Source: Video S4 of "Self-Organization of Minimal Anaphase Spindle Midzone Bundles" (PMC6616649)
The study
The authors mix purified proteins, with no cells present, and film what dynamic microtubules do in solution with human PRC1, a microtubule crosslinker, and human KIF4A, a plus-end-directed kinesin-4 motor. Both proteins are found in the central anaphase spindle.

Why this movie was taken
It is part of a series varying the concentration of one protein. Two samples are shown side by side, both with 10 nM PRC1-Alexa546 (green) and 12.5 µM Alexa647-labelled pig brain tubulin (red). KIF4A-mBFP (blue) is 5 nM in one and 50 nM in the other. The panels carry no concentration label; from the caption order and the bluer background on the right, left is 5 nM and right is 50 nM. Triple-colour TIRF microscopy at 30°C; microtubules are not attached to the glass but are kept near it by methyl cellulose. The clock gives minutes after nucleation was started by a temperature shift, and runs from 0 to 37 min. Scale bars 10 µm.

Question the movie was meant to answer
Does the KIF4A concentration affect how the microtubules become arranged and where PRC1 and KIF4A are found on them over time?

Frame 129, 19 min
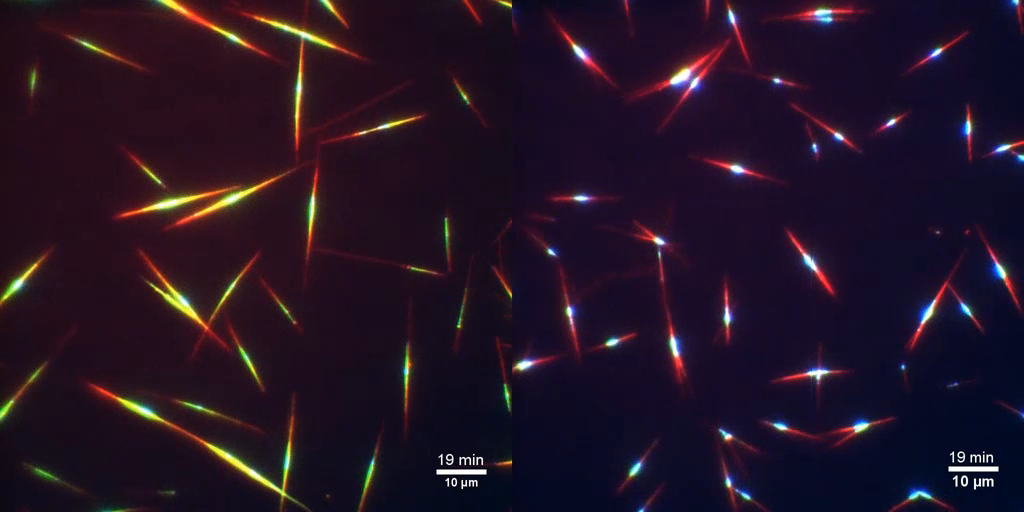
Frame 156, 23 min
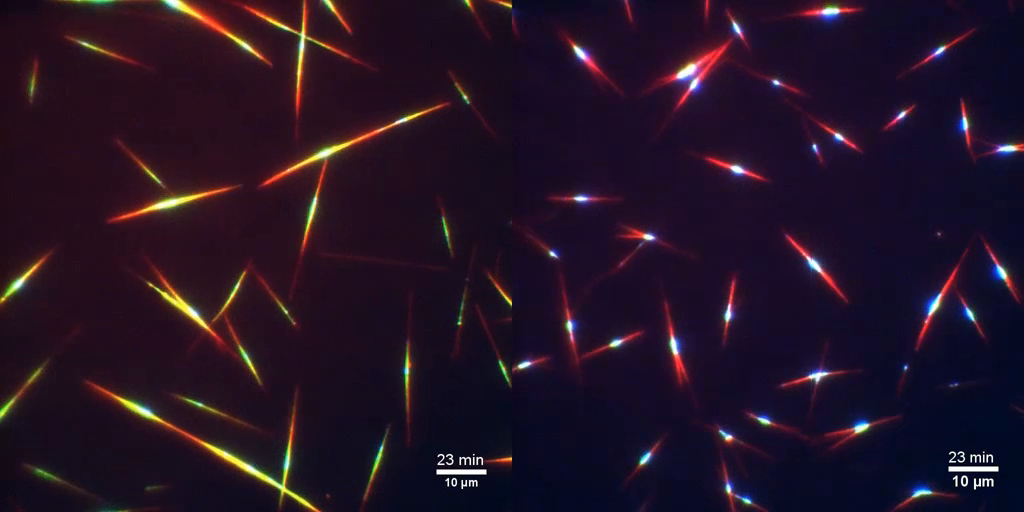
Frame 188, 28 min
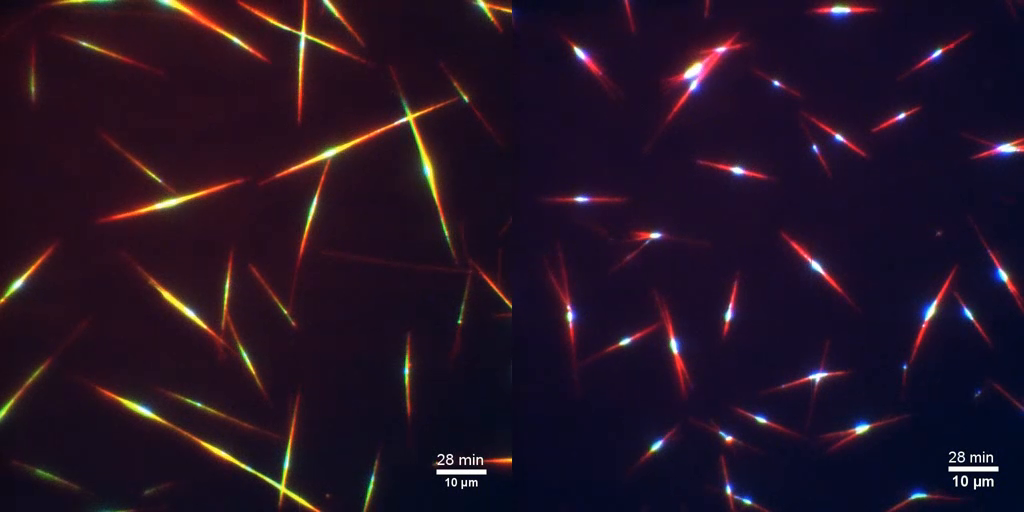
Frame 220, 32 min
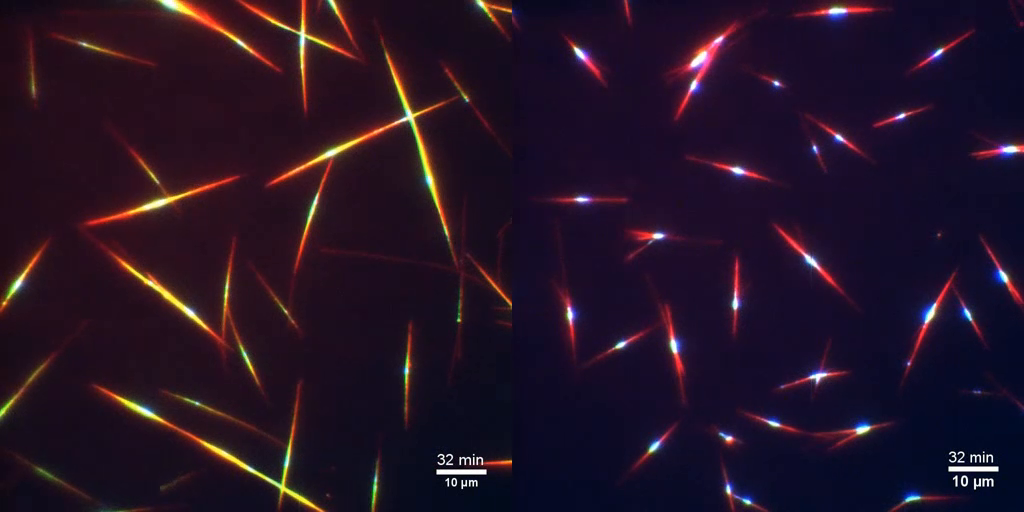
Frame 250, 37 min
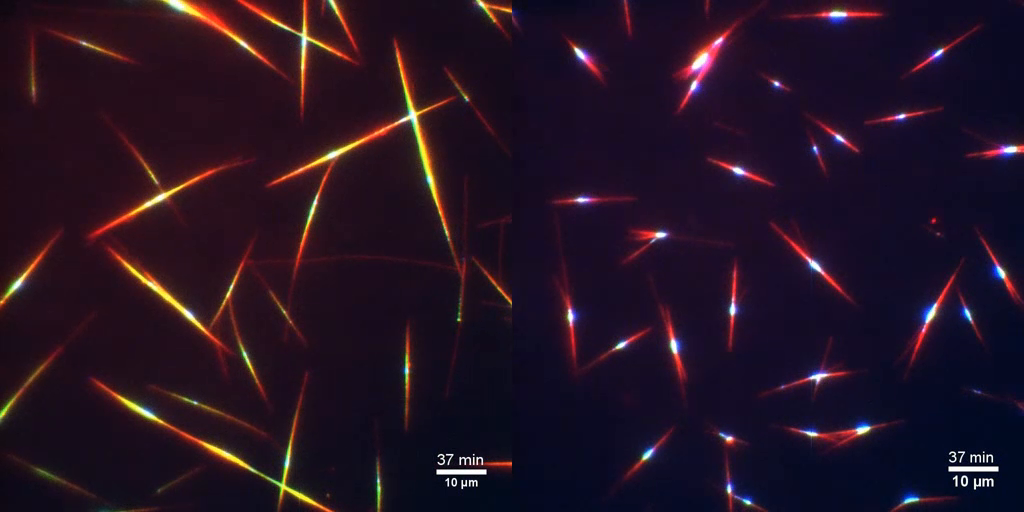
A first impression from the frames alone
Linked PRC1/KIF4A cores converge abruptly, then either fuse or stop about 10 µm apart. Seen: one pair of cores closes from about 15 to 8 µm within about a minute, abuts by 28 min and becomes one core by 32 min. Another pair closes from about 17 to 11 µm just as suddenly, then holds near 10 µm to the end. Similar starts end differently. Inference: the first step may be crosslinker-driven zippering of aligned arms. Only some contacts would then have the polarity or motor engagement needed to bring plus ends together. Each outcome rests on one pair.

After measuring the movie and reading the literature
Touching microtubule bundles pull together; some stop short
When two self-made microtubule bundles touch, their protein-rich centres are often pulled together and can merge, as the authors already report; the pair said to stop 10 µm apart had been still for only the last 1.5 minutes of the film.

Two proteins, PRC1 and the motor KIF4A, gather growing microtubules into small bundles with a bright core and two arms. The finding says that linked cores converge abruptly, then either fuse or stop 10 µm apart. The tests that would settle cause (polarity marks, dead motor, no ATP) cannot be run on these films.

Both motions are real. In pair A the cores sat 15.1 ± 0.2 µm apart for almost six minutes, then closed to 1.85 µm in 11 frames, about 136 nm/s. Both cores moved. Full fusion is less sure, because the small core remains a shoulder on a saturated peak. Pair B closed from 20.8 to 10.45 µm in about 3.7 minutes with a pause at 11.5 µm, then stood still for 1.5 minutes until the film ended. Thirty-three neighbouring pairs changed by at most 5 µm.

Of 8 linked pairs followed in KIF4A films, chosen by eye or from a pair search, 7 moved closer and 3 clearly became one core. In the single PRC1-only film I found no core convergence, although some tracker alarms there were not inspected.

The paper infers that plus ends sit in the core. Arms that meet should then be antiparallel, and a plus-end motor would pull the cores together. That makes the reader's polarity idea unlikely, though untested. Some speeds speak against a pure motor account: one capture moved faster than 0.8 µm/s and then stayed about 19 µm apart (by eye), and A and an mmc4 pair beat published sliding averages. Passive zippering may therefore help the first alignment.

The 'two outcomes' claim is weak. Pair A also waited, for longer than B, before closing, so B's short halt is not shown to be an end state. One linked pair, in mmc4 right, stays 12.1-12.6 µm apart for about 21 minutes. Jamming or blocked arms could hold it (inference).

The source paper already states that touching bundles fuse and align by KIF4A motility, shows one event in Figure 2B, and did not see it without KIF4A. Kinesin-4 asters also merge. What I did not find in the parts read is the waiting time and lasting linked pairs. That rests on very few pairs.

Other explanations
1. Passive PRC1 zippering for the first step, then motor (the reader's view). For: arms bend into alignment; the left-panel capture was faster than the motor speed (by eye, 1 event); A and the mmc4 pair exceed published sliding averages. Against: in the PRC1-only film arms contact and align without core convergence that I could find. About 30% as a contributor to first alignment; about 10% as the cause of core convergence.

2. Contacts differ in polarity, so only some can bring plus ends together (the reader's view). Against: arm-to-arm contacts between symmetric bipolar bundles should all be antiparallel (inference from the paper's polarity). Not tested with polarity marks. About 10%.

3. B is truly arrested by geometry or by PRC1 jamming. For: 1 of 8 pairs (mmc4 right) holds at 12.1-12.6 µm for about 21 min; published sliding slows or stalls at high density. Against: only 1.5 min of hold in B, which had already paused at 11.5 µm and restarted. About 35%.

4. Drift, flow or diffusion. Neighbouring cores stay put. Below 5% for A and B. Free diffusion does move unlinked cores: B's own pair went from 13.4 to about 20 µm apart between f100 and f140.

5. Video artefact. Codec-like jumps exist at f158, f206 and f227, but the distance curves run over many frames. Below 3%.

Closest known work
Nearest: PMC6616649 (source; opened). Same system; fusion driven by KIF4A, not seen without it. What is left over: distance traces, waiting time before closing, and pairs that stay linked.

PMC9835929 (Lemma 2022; opened): kinesin-4 with stabilized microtubules; motor-rich cores form where ends join, merge into asters, and asters merge into wormlike structures. Same kind of coalescence; no pairwise hold at a fixed distance in the passages read.

PMC6200392 (Wijeratne and Subramanian 2018; opened): PRC1/Kif4A slide antiparallel pairs at tens of nm/s, slow in dense regions and stall when end-tags collide; premature stalls are rare (5%). Single filament pairs on glass, not bundles.

PMC10367440 (PRC1/MAP65 condensates and asters; seen in search only, not opened).

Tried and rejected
Automatic pair search over both panels: it recovered A and B, but its hits before about frame 60 look mostly like free-bundle diffusion and were not counted; other hits were not each checked. PRC1-only tracking raised alarms. Two, (323,241)-(375,133) and (624,439)-(561,474), were checked in images: the tracker slid along a streak and onto a neighbour. Others near the lower right, such as (925,801)-(944,960) going from 15.7 to 10.9 µm, were not inspected closely, so 'none without KIF4A' rests on the frames in a check and the paper's own statement. A check coordinates for the left-panel event were wrong; a check replaces them, by eye. Trackers can jump to the brighter core in the last few µm, so fusion was judged from frames. Drift, repeated frames and saturation were checked.

